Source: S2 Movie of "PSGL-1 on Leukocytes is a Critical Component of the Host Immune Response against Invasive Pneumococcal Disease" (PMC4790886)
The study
The authors ask whether PSGL-1, a selectin-binding glycoprotein on the surface of leukocytes, has a part in how phagocytes deal with the bacterium Streptococcus pneumoniae. They use the human cell line HL-60 differentiated to granulocytes, and mice lacking PSGL-1.

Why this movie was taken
It is one of a pair following bacteria and phagocytes live by confocal microscopy with environmental control. Here the HL-60 cells were treated for 1 h with KPL-1, a monoclonal antibody that blocks PSGL-1, and infected with S. pneumoniae strain D39 (serotype 2) expressing GFP; the companion movie has PSGL-1 active. Single panel: HL-60 cells in greyscale transmitted light, unlabelled; bacteria in green (GFP). No marker shows PSGL-1 itself or separates bacteria inside a cell from those on or over it. The caption gives 30 min of infection; the printed clock runs from 00:00:00 to 00:28:12, 29 frames, about 1 min apart if evenly spaced, some apparently repeated. Scale bar 50 µm.

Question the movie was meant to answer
When PSGL-1 is blocked, how do the bacteria and the HL-60 cells behave towards each other over about half an hour?

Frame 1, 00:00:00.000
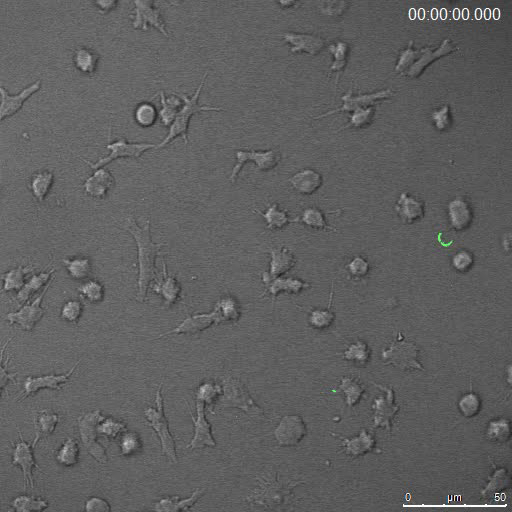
The system is a meeting between a phagocyte and an encapsulated bacterium. HL-60 cells differentiated to granulocytes stand in for neutrophils, which crawl by actin-driven protrusion, touch a bacterium, bind it through surface receptors and wrap membrane around it. Pneumococcus resists this: in other work, the D39 capsule limits complement deposition and receptor access. PSGL-1 is best known for tethering leukocytes to selectins and for signalling toward integrin activation. Here KPL-1 blocks it, to test whether it also helps these cells capture or ingest bacteria.

At the start, most HL-60 cells are attached and look viable. Some are spread or elongated with long thin processes, others are rounded with a ruffled or spiky edge, so blocking PSGL-1 has not prevented adhesion to this surface. The mixture probably reflects uneven differentiation and activation.

Bacteria are scarce. GFP marks one curved chain, roughly 10 µm along its arc and so probably several cocci still joined after division, lying in the gap between two compact cells a few micrometres away. A much smaller group, perhaps one or two cocci, sits just off the edge of a ruffled cell. Neither is clearly in contact with a phagocyte, so both appear to be extracellular. A single frame cannot show whether any cell is approaching them.

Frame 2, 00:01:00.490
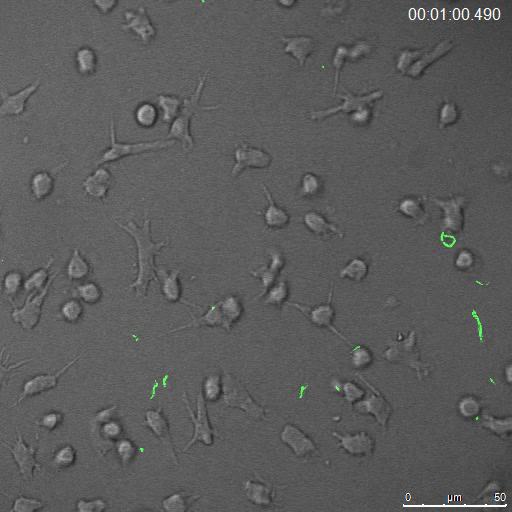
Pneumococci are now reaching the phagocyte layer. Single cocci and chains, the longest about 15 µm, lie across a field that held two groups a minute ago. Division takes tens of minutes and pneumococci do not swim, so they have probably settled or drifted into the optical section; a small focus shift could also contribute.

The HL-60 cells remain motile with PSGL-1 blocked: some have changed outline or drawn out thin processes within a minute. Most cells also lost their spiky edges and gained bright centres together, which fits a focus step at least as well as actin remodelling, so the smoothing is not evidence of a cell response.

Some bacteria now meet cells. The curved chain appears as a closed loop against the end of the neighbouring cell, which has elongated; the chain either curled or came more fully into focus. Another chain lies along the edge of a rounded cell, where a neighbour's process ends, and a small group overlies a spread cell. These are contacts or overlaps, not demonstrated uptake, and most chains still lie free between cells.

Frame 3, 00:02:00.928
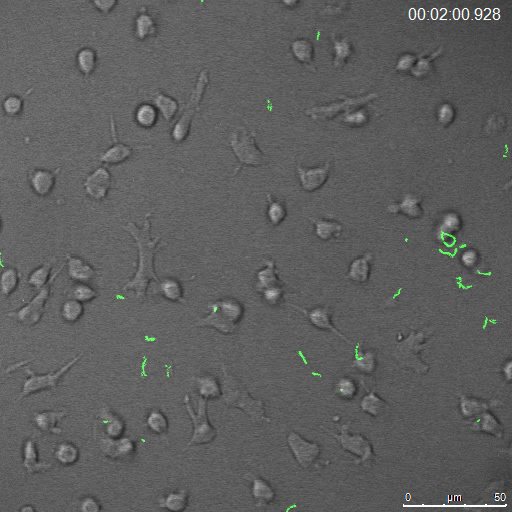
Pneumococci keep arriving among the HL-60 cells, and a few now look held by them. Free chains are more numerous and most do not keep their earlier places, so they are probably drifting and settling rather than attached.

By contrast, the looped chain has stayed put for a minute while its neighbouring cell rounded up against it, with a small extension along one side. The cell may be gripping it, although the chain could simply be stuck to the substrate. At about 8 µm across, the loop is nearly cell-sized and would be hard to engulf whole. The small group on the spread cell also remains as that cell retracts its long process, which fits binding or uptake. Another cell now overlaps GFP signal that lay beside it before, probably by moving onto the bacteria.

With PSGL-1 blocked, the cells thus still crawl and reshape within a minute and can meet bacteria; ingestion remains unproven.

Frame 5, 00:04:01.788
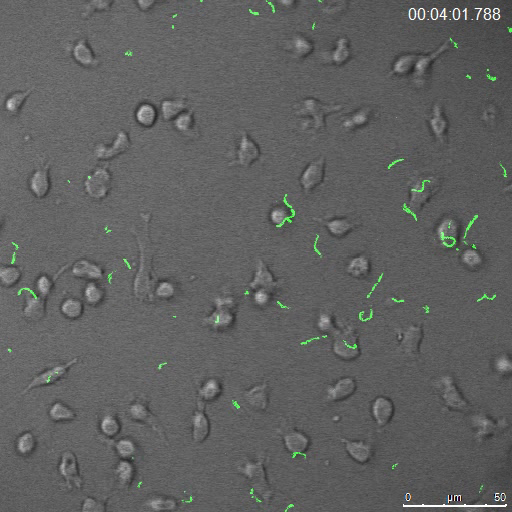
The phagocytes are now engaging more pneumococci, and the clearest case is the looped chain. The cell that was pressed against the loop has spread, and its outline now encloses it. The loop has stayed in place but become smaller and flatter, with faint GFP spots further into the cell. Because the cell moved over the chain, active capture is now likelier than chance overlap, probably by actin-driven membrane extension. My doubt that so large a loop could be engulfed is therefore weaker, although the cell may only be lying on top of it.

The small group on the once-spread cell has stayed with it as the cell contracted, which fits firm binding or uptake. Elsewhere, a chain about 20 µm long curves around a rounded cell, and others overlie or border spread cells.

Still more chains have arrived, most of them lying free. PSGL-1 blockade thus has not abolished contact, and probably not capture; its efficiency cannot be judged without the companion movie.

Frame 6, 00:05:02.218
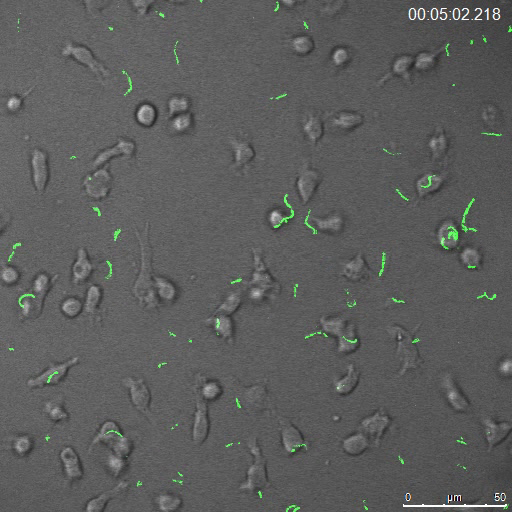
The phagocytes are now reshaping the chains they hold, stronger evidence of capture than overlap alone. In the cell that spread over the loop, the chain has folded into a tight coil with arcs following the inside of the cell's outline. Bending to the cell's contour suggests the chain is inside or being wrapped, although a second chain could be adding to the signal. The spread cell beneath an S-shaped chain has contracted into a compact body; that chain stayed with it and curled to fit, while one that bordered it now lies free. Actin-myosin contraction is probably pulling in bound bacteria and leaving unbound ones.

Capture is uneven. The rounded cell beside the 20 µm chain now touches mainly one end, so long chains may resist wrapping. Another cell's narrow end has met a nearby chain. A free hooked chain has broken into faint spots, probably by leaving focus rather than dying.

PSGL-1 blockade therefore still permits firm binding and probably some uptake.

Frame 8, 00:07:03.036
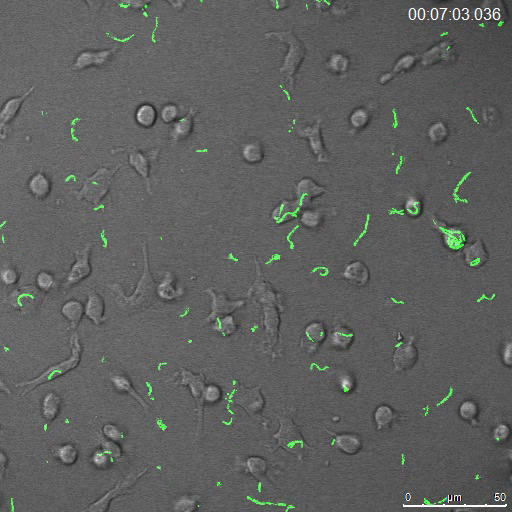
The phagocytes are now packing chains into compact bundles, and some cells hold more than one. The cell with the tight coil is nearly filled with GFP, and a bundle trails about 10 µm from one side. Two minutes is too short for growth to explain so much signal, so it has probably gathered another chain, still partly outside. Its neighbour's edge-bound chain has folded into a small closed loop. The S-chain cell has rounded to about 8 µm with its chain curled within the outline. Two cells that shared a patch with two chains have separated and rounded, each now carrying GFP, one as arcs along its contour. This repeated pattern fits wrapping followed by cortical contraction, though surface binding remains possible.

The 20 µm chain is folding over its first cell while its far end meets a second. Length thus seems to slow capture rather than prevent it. Many chains remain free, some unmoved and probably stuck to the substrate. Capture persists despite PSGL-1 blockade, but intracellular killing cannot be inferred from GFP.

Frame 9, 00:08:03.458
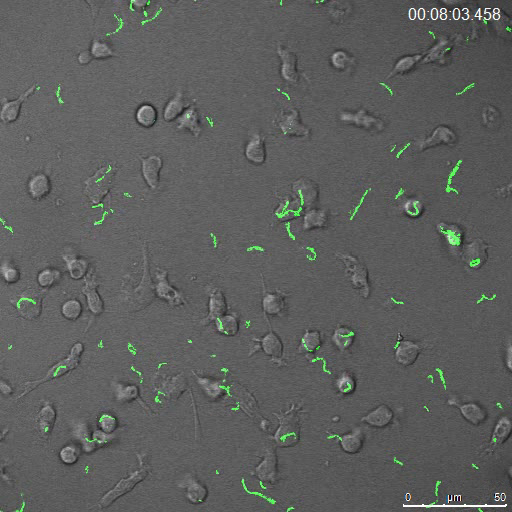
The phagocyte packed with the tight coil appears to be gathering in the chain that trailed outside it. Its body now reaches along that bundle, and the GFP has condensed into a clump with a short strand lying within the outline. Protrusion along the chain followed by contraction would fit, though the cell could still be folding bacteria onto its surface.

Elsewhere capture is steadier. The S-chain and small-loop cells keep their curled chains, while the free chain beside the S-chain cell has swung away, so mere proximity does not mean binding. The 20 µm chain still spans two cells with little progress, consistent with length slowing wrapping.

Other cells stay active: several rounded ones have elongated within a minute, and a spread cell now covers scattered cocci where it, or a neighbour, has crawled. Their GFP is fainter there, which focus could explain as well as uptake, so killing cannot be inferred.

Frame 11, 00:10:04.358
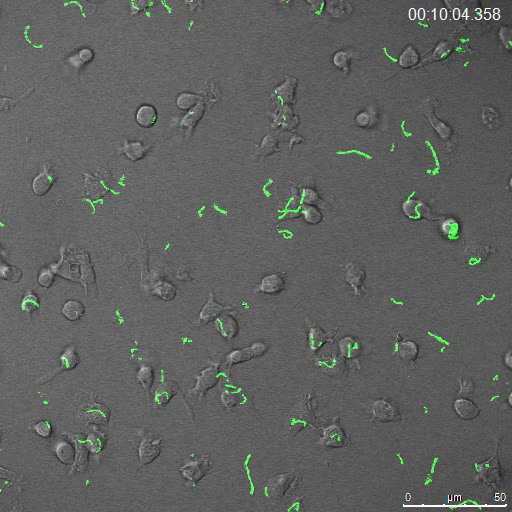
The phagocytes are still consolidating their bacteria, now by contracting around or crawling onto bound chains. The tight-coil cell has rounded up, and its GFP is a compact mass against one side, so the trailing bundle has probably been gathered in. A spread cell with an arc-shaped chain has shrunk beneath it, bending the chain into a cap. Another appears to have crawled onto a chain that projected from its edge and now lies folded within its outline. The S-chain cell has instead elongated and its chain has opened out with it, so cell shape and chain remain mechanically coupled; a second short chain touches its edge.

Capture is not uniform. The small loop now sits at the rim of its flattened cell, which makes surface or substrate attachment likelier than my earlier wrapping reading. Where several cells meet long chains, the cells have rounded but the chains remain straight and project beyond them.

With PSGL-1 blocked, binding and gathering persist, but complete internalisation remains unproven.

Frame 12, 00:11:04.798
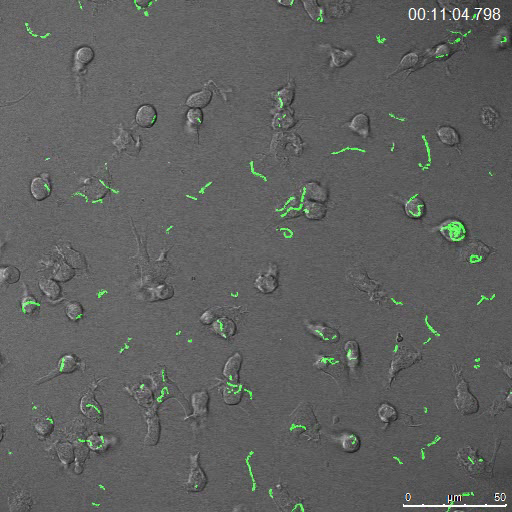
The phagocytes are now carrying their bacteria as they crawl and change shape, firmer evidence of attachment than overlap alone. In the tight-coil cell, the one-sided GFP mass has opened into coils that nearly fill the body and follow its rounded margin. This favours internalisation or close wrapping, though a shift in focus or cell orientation could also spread the signal. The S-chain cell has rounded again and its chain has curled with it, while the second short chain still projects from its edge. A cell with an arc-shaped chain has elongated with the arc along its new contour, and another has rounded up several micrometres away, keeping its GFP.

Gathering is not always lasting: one folded chain has opened out as its cell spread. The straight chains across the three-cell group still project. A flat, ruffled cell has extended almost to a free chain, by chance or chemotaxis.

PSGL-1 blockade thus still permits retention during movement.

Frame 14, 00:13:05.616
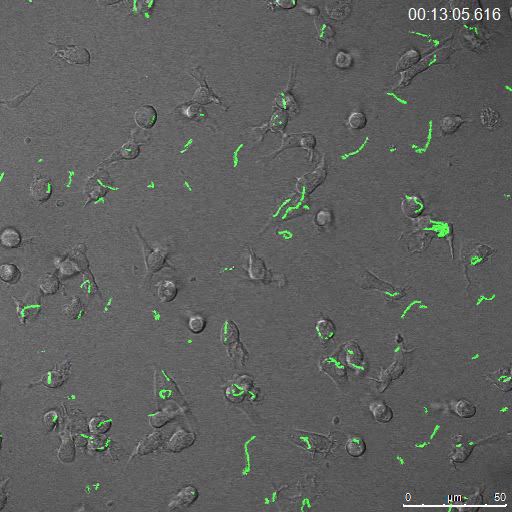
The phagocytes are still catching and gathering pneumococci, but what they hold is not locked into a fixed shape. The flat, ruffled cell that had almost reached a free chain has extended over it, and the chain now lies within its front end. Continued advance onto the target makes chemotaxis or contact guidance somewhat likelier than chance.

The tight-coil cell has spread into thin sheets and long processes, and its coil has opened into a fan of strands massed at one side. The cell keeps its load, but this reversal weakens my reading of full internalisation: the strands could lie in a deforming vacuole or on the surface. The S-chain cell has rounded, and its projecting chain now appears folded along the rim.

In the three-cell group, one cell has elongated and a rounded cell, probably another member, now sits apart, while the long chains stay nearly straight over the remaining flattened cell. With PSGL-1 blocked, cells thus still capture, but some contacts with long chains probably end without uptake.

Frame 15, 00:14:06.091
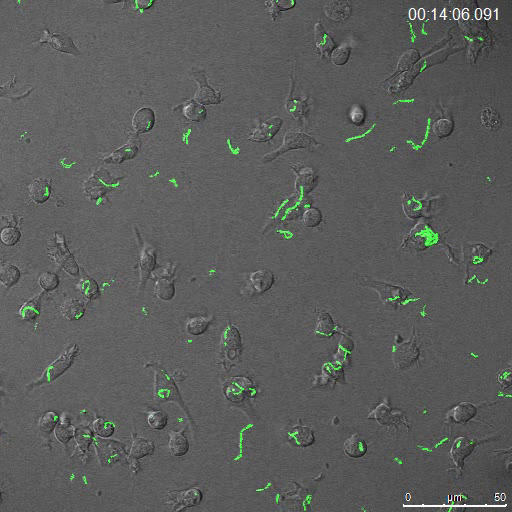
The phagocytes are still taking hold of chains with PSGL-1 blocked, and one appears to reel in a distant chain. A minute ago the cell with the small loop had a thin process about 15 µm long, reaching toward a chain that had lain still for 9 min. The chain has now moved about 10 µm, to the tip of the shortened process. Retraction of a process that had bound it is the likeliest cause, since drift would have had to begin at that moment and in that direction. Macrophage filopodia elsewhere also hold surface-bound bacteria (PMC3791455).

The tight-coil cell has contracted from its thin sheets, gathering the fan of strands into a denser mass at one side, so last minute's opening was reversible. Its neighbour has flattened again and its chain has uncurled. This coupling fits bacteria bound to, or enclosed in, a deforming cortex.

The elongated cell that took a chain into its front end has broadened there, and part of the nearby hooked chain now lies against that edge, pulled in or drifted.

In the three-cell group the cells move but the long chains do not. Those chains are probably stuck to the substrate, so anchorage as well as length may resist capture, although the reeled-in chain shows that a settled chain can be shifted.

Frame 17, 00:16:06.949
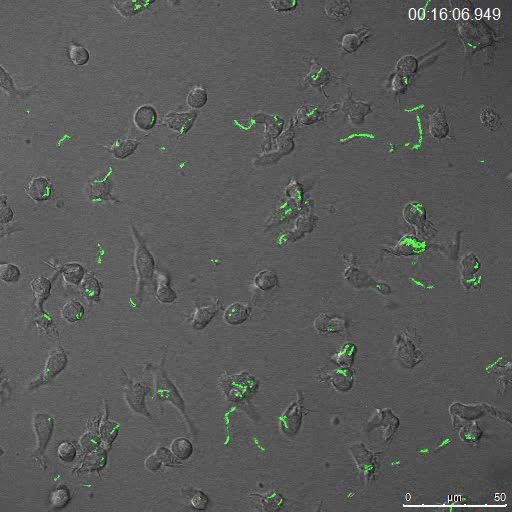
The phagocytes still hold bacteria with PSGL-1 blocked, and the cell that reeled in a chain has now drawn up against it: its contracted body reaches over the chain, which lies at its margin near what remains of the small loop. A thin process followed by the cell body can thus collect a chain that drift had not delivered.

Several other loads look shorter and spottier. The looped chain on another flattened cell has become small pieces, and a crawling elongated cell keeps only a spot where an arc lay. The optical section has probably left the substrate, because fixed specks there are blurred and a long-stationary coccus has vanished, so bacteria low in or under cells may be out of view. Fragmentation, loss or early quenching remain possible, but the tight-coil cell still carries a dense mass and killing is not shown.

In the three-cell group, ruffled cells now overlie the long chains, of which short segments remain visible; cell forces may have bent or broken them, or only parts are in section.

Retention is uneven. The cell that took a chain into its front end now shows only a spot in a narrow extension, while a chain lies free nearby, possibly the one it released. Conversely, the tight-coil cell's neighbour has rounded with its chain capped under its contour.

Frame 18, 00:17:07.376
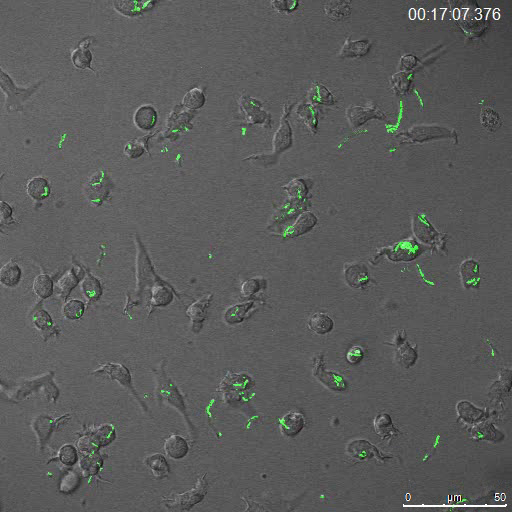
The phagocytes are still hauling their bound bacteria along, but they may also shift chains without taking them in. One chain-bearing cell has crawled about 10 µm with its chain to meet another loaded cell, and two touching cells have separated, each keeping its GFP. The tight-coil cell and its neighbour have both elongated without losing their loads, so attachment withstands repeated remodelling.

The free hooked chain behaves differently. A compact cell beside it has elongated across its former position, and the chain now lies about 12 µm away, its foot near the tips of that cell and another. Cells may have pushed or pulled it, since it moved further in this minute than in any earlier one. However, the intact chain had already drifted nearly 50 µm since 5 min, mostly with no cell against it, so flow or rolling could also account for the move. Touch has not yet become wrapping.

The cell with only a spot in its narrow extension appears to have rounded up, showing a short chain within its outline. My suggestion that it released its chain is therefore weaker; part may have been folded out of the section. PSGL-1 blockade thus still permits retention, while some contacts bring no capture.

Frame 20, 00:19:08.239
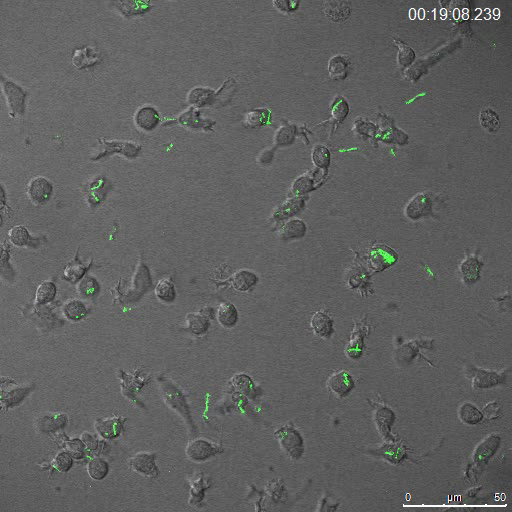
The phagocytes are now turning a contact that had only moved bacteria into apparent capture. The cells near the foot of the long hooked-chain limb have converged, and that straight limb has been replaced by short, branched GFP pieces between and over their ruffled bodies. They have probably folded or broken it, so contact without wrapping can precede gathering, though part may have been swept away.

The tight-coil cell has rounded with its mass curved inside the margin, and one of the two cells that had separated with their loads has sent out a ruffled extension while keeping its bacteria, so retention persists under PSGL-1 blockade. The tight-coil cell's neighbour, the S-chain cell, has crawled away showing only a spot. The cell that reeled in a chain now shows only faint specks.

The three-cell group has become a file as other cells joined, perhaps drawn by shared signals, and its chains are reduced to small spots. Free bacteria in view have also fallen by about half in two minutes, while bacteria overlying cells have not. This fits a section that has risen from the substrate into the cell bodies, so the specks and spots may be bacteria out of section. Loss and GFP quenching remain possible; killing is not shown.

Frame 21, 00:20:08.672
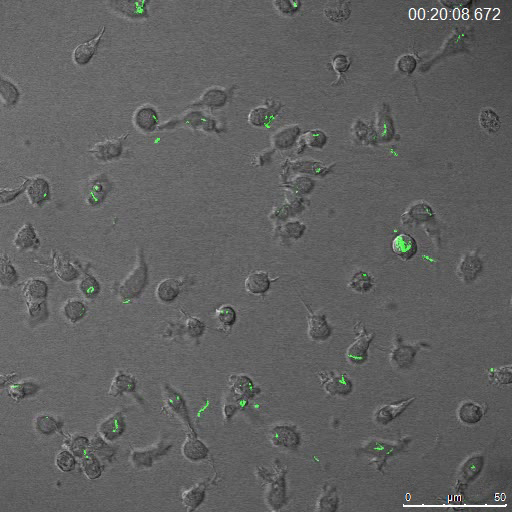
The phagocyte with the tight coil now gives the strongest sign of internalisation so far. It has separated from the small spotted cell beside it, shifted about 11 µm and rounded into a sharp-edged sphere, with a dense GFP mass surrounded by a clear rim. Actomyosin contraction probably moved the body and its bacteria together. Rounding could also mean loosening attachment or stress, and bacteria on top could look similar.

Capture also looks firmer near the former hooked chain: an elongated cell beside its partner now carries GFP along its axis. By contrast, a strand that bridged a smooth rounded cell and a spread cell is gone. The GFP at the rounded cell's margin is not evidence of retrieval, because that cell has kept its place from the start and has carried bacteria there since 10 min. It shows that pneumococci can stay bound for minutes to a cell that is not crawling or ruffling, so GFP along a contour does not by itself mean phagocytosis.

The cell that had crawled away showing only a spot now shows a longer streak, so part of that load had probably been folded out of section rather than lost. Some free rods have disappeared, by uptake, drift or focus. PSGL-1 blockade still permits retention; killing remains untested.

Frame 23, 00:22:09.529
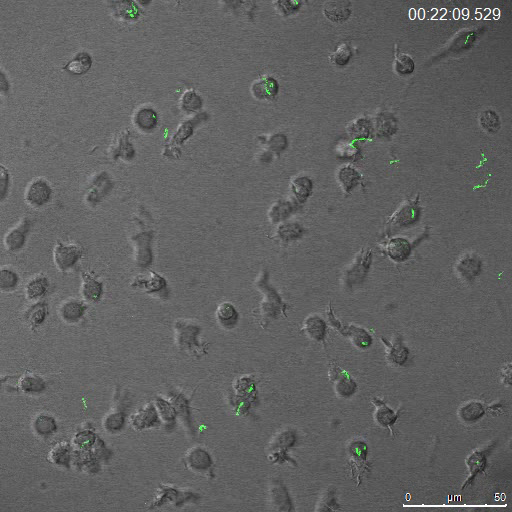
The most heavily loaded phagocyte has abruptly lost nearly all visible GFP. A rounded cell with new ruffles and processes occupies almost exactly the sphere's place and shows only faint haze, so it is probably the same cell. Its bacteria could have lysed, been quenched in an acidic, oxidising phagosome or been released, but a dense load gone within two minutes fits at least as well with its leaving the thin optical section as the cell changed shape. The section now lies above the substrate, whose fixed specks are strongly blurred, so bacteria low in or under a cell are hidden. The loss therefore neither supports nor excludes the internalisation suggested a note ago.

Other cells also carry less GFP. Several bright free chains are newly arrived, probably in fluid at this height; their brightness argues against general bleaching but not against a focus effect. Retention continues: one cell has probably crawled about 14 µm with its beaded chain.

The file of cells has partly dispersed, so any shared attraction was temporary. A bright chain about 13 µm long now lies between ruffled cells and a pale, out-of-focus one, either newly arrived or released. With PSGL-1 blocked, encounters continue, but the fate of captured bacteria is unresolved.

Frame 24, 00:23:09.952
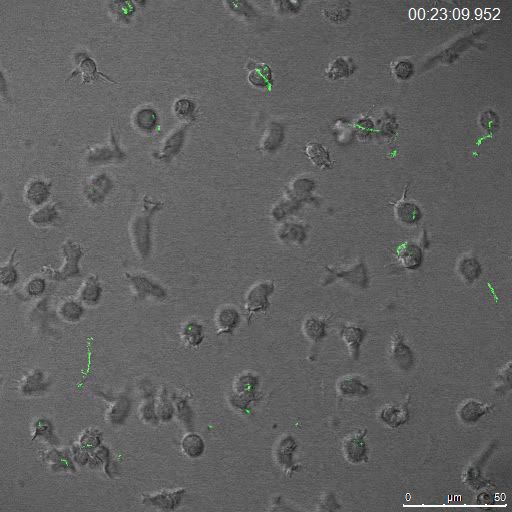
The most heavily loaded phagocyte shows bright bacteria again: its position is held by a rounded, spiky cell with a curved GFP cap along one margin. Such rapid recovery argues against lysis or lasting quenching as the cause of last note's loss. If it is the same cell, its load probably left the optical section and part of it returned as the cell rotated or reshaped, though newly bound bacteria are possible.

Other cells differ. The neighbouring chain-bearing cell has rounded and its rod is now fainter spots, while an elongated cell that carried a short chain has stretched thin and shows no GFP; loss, folding out of section and quenching remain open.

Contacts continue with PSGL-1 blocked. A chain now reaches onto a round, granular cell that has stayed in place since about 4 min and is probably inert, so drift most likely brought the chain to it. The chain between ruffled cells has straightened across them, and another cell's clustered GFP has become a rod projecting past its edge, through unfolding or new contact. Fresh chains, one about 23 µm, lie free.

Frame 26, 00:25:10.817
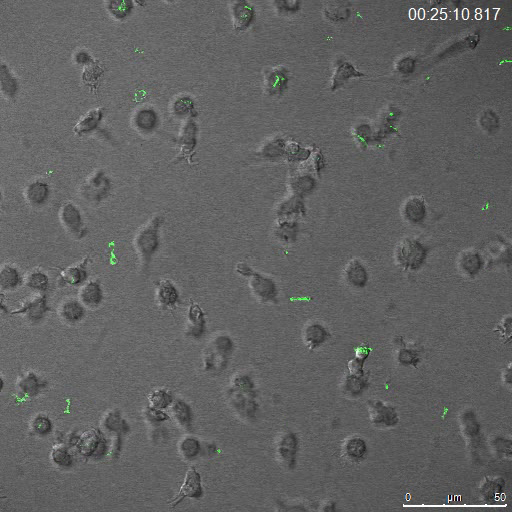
The phagocytes are gaining and losing visible bacteria at the same time. The cell whose rod projected past its edge has shifted about 8 µm and now holds a shorter, thicker bundle within its outline, which fits crawling and folding of a bound chain. In contrast, the cell at the heavily loaded phagocyte's position shows almost no GFP for a second time, and its neighbour has lost its spots. Several cells faded together and one has already recovered, so movement out of the section or a focus shift is likelier than killing, though release is possible.

The rounded cell that a chain had reached onto is now bare and the chain is gone, so that contact probably ended without uptake. The chain across the ruffled cells has become separate pieces at their margins, perhaps pulled apart.

Free bacteria keep turning over: the 23 µm chain has drifted away and others have arrived. A dense bundle caps a refractile body above a cell, perhaps a loaded cell settling in. With PSGL-1 blocked, binding persists but looks impermanent.

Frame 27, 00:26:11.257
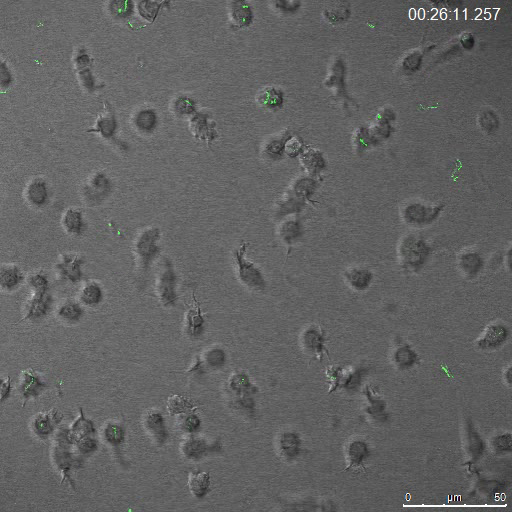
The phagocytes are again drawing bacteria onto or into themselves, with contraction and spreading both at work. Near the lower left, a cell with a chain along its edge has become compact and spiky, and the chain now bends across its body, which fits retraction of a bound chain. An elongated cell nearby has rounded with a short rod within its outline, probably refolding the faint piece beside it, although a nearby free chain that vanished is another possible source.

Loads still change form. The cell that had folded a projecting rod into a bundle has moved about 9 µm and rounded, and its GFP has opened into several pieces within the outline, so that bundle stayed attached.

The dense bundle on the refractile body is gone, leaving ruffled cells with small spots; dispersal or detachment is as likely as the settling I proposed. Free chains also turn over, several vanishing as others arrive. With PSGL-1 blocked, capture continues, but its endpoint stays unproven.

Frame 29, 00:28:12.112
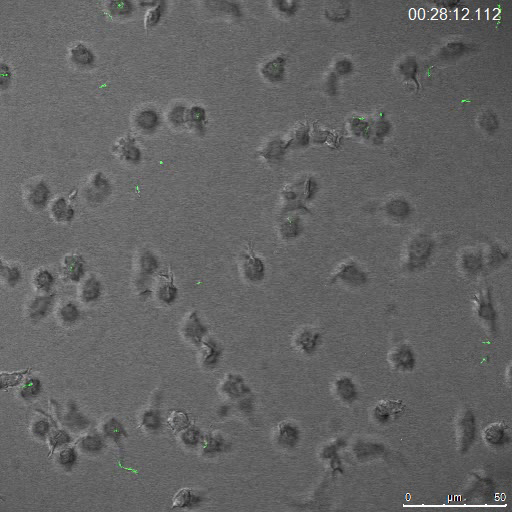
The phagocytes end the movie still crawling and holding some bacteria, but few loads remain visible. The spiky cell with a chain across its body has rounded, and a short, thick GFP piece lies within its outline, which fits continued folding of a bound chain. The loaded pair has also kept GFP and now adjoins a file of ruffled cells.

Elsewhere, loads shrink: the cell whose bundle had opened into several pieces has probably crawled about 14 µm and shows only faint specks, and other GFP-bearing cells look bare. The rounded cell that held a short rod keeps one spot, while a bent chain lies near the tip of its thin process, either released or newly arrived.

Only about one cell in twenty now shows clear GFP, against about a third at 20 min. Cell centres are dark and blurred and most fixed specks on the substrate can no longer be resolved, so much of this fall is probably bacteria below the optical section; release or quenching could add to it. With PSGL-1 blocked, encounter, binding and probably some uptake were seen during the half hour, but these last frames cannot show clearance or killing.

